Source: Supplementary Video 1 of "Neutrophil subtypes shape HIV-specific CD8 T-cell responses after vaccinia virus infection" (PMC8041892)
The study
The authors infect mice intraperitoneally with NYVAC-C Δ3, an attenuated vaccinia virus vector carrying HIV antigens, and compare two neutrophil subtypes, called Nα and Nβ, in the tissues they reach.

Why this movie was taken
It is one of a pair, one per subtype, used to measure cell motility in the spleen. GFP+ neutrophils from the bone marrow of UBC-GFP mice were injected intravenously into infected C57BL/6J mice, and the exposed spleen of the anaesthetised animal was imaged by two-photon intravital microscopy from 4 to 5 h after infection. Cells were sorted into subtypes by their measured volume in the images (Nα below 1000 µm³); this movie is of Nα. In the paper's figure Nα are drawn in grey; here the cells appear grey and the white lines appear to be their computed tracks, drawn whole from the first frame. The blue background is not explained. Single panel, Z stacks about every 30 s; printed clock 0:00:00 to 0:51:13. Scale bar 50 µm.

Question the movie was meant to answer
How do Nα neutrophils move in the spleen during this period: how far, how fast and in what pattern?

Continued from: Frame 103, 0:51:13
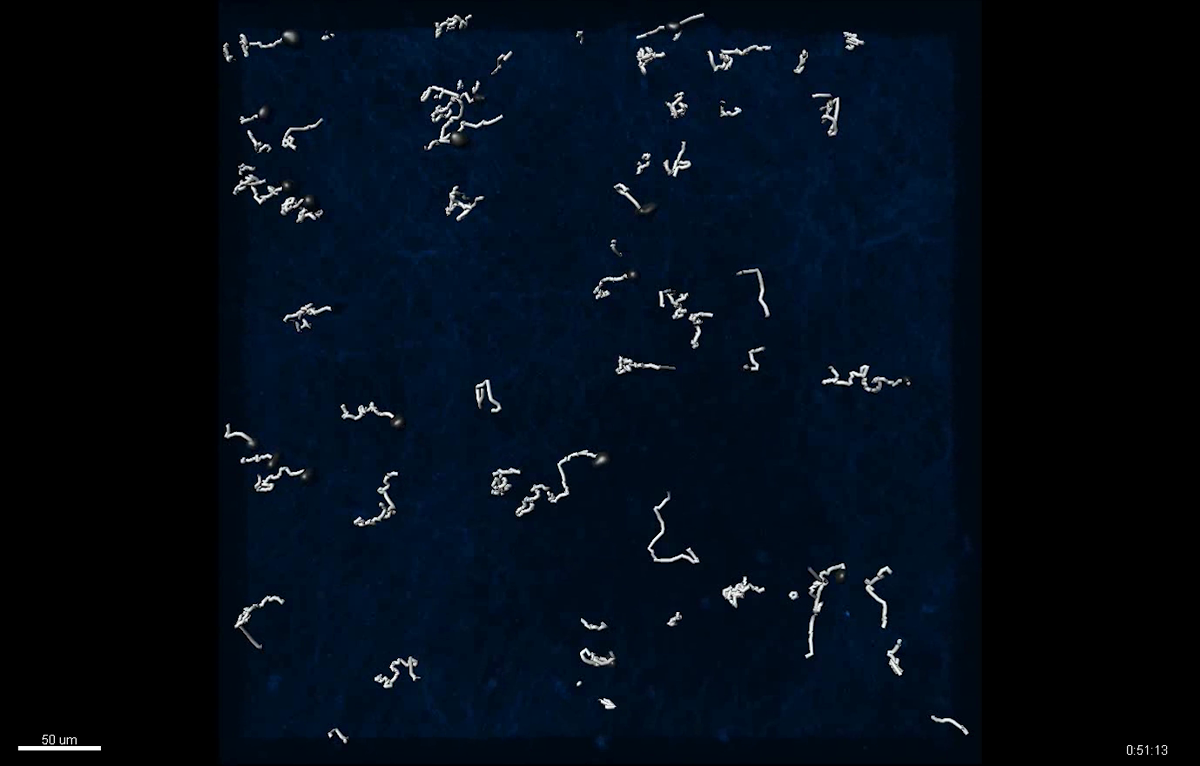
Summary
Donor Nα neutrophils in the infected spleen mostly hold local positions, and a few briefly crawl. Neutrophils generally crawl by pushing an actin-rich front and contracting the rear; actin, adhesion and chemoattractants are not labelled here. From the start, scattered single cells mostly shift within a cell diameter over several minutes. One neutrophil runs 35–40 µm between about 8 and 11:38, turning sharply. Another travels some 50 µm or more around a bend by 19:13, pausing briefly. Shorter bursts of about 10–16 µm follow: below the centre and in the loose group (27:48 to 30:50), within one knotted track (34:49 to 36:18), out of the loose group (41:46 to 43:16) and in the upper centre (47:44 to 49:44). From 36:18 to 51:13, widely spaced cells shift roughly 13–19 µm the same way, and the fibrous background moves about as far, so tissue drift dominates this shared motion. Cells appear and vanish throughout, often without crawling in or away, and no swarm of Nα forms.

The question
Partly answered. Most Nα stay within about 10 µm over several minutes, in tight, tangled paths; a minority run 10–50 µm. Active bursts reach roughly 5–10 µm/min, while slow cells make net progress of about 1–2 µm/min or less, close to the drift. The pattern is local searching with intermittent runs, without convergence. Frames from 8 to 13:09 and the comparison of 0:00 with 19:13 show real crawling best; 36:18, 45:15 and 51:13 show the shared shift that lengthens tracks and straightens their ends. Depth changes, volume sorting, merged surfaces and lost detection break tracks, so population averages need drift-corrected data. This movie alone cannot compare Nα with Nβ, although the matching Nβ movie shows the same field at the same times.

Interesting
1. Runs are separated by stalls, often near turns (11:38, 30:50). Cells may lose polarity, adhere or meet obstacles in the meshwork. The pattern is fairly certain, the cause is not. Imaging Lifeact neutrophils with labelled reticular fibres and vessels, with integrin or chemokine-receptor blockade, would test these.

2. Some neutrophils change subtype during the recording. At 10:07, about 13:39 and 14:10, 22:45 and 48:14, Nα vanish just as an Nβ object covers the same spot in the matching movie. Some are probably surfaces merging as cells touch; others may be one cell changing measured volume. The takeovers are fairly certain, their cause is not. Sprinters, travellers and most other losses checked have no such successor. Following all GFP+ cells without the cut-off, with subtype markers, would test whether Nα and Nβ are stable kinds of cell.

3. Close Nα, including the central pair, draw in no other Nα, and the loose group spreads. In Listeria-infected mouse spleen, myelomonocytic cells do swarm around infected foci in the subcapsular red pulp (PMC3063765), and LTB4 relay organises neutrophil swarms in damaged tissue (PMC7372224). Here the trigger or relay may be weak or absent. Lack of Nα swarming is fairly certain in this volume, but Nβ are hidden. Focal laser damage, labelled infected cells and an uninfected control could separate these.

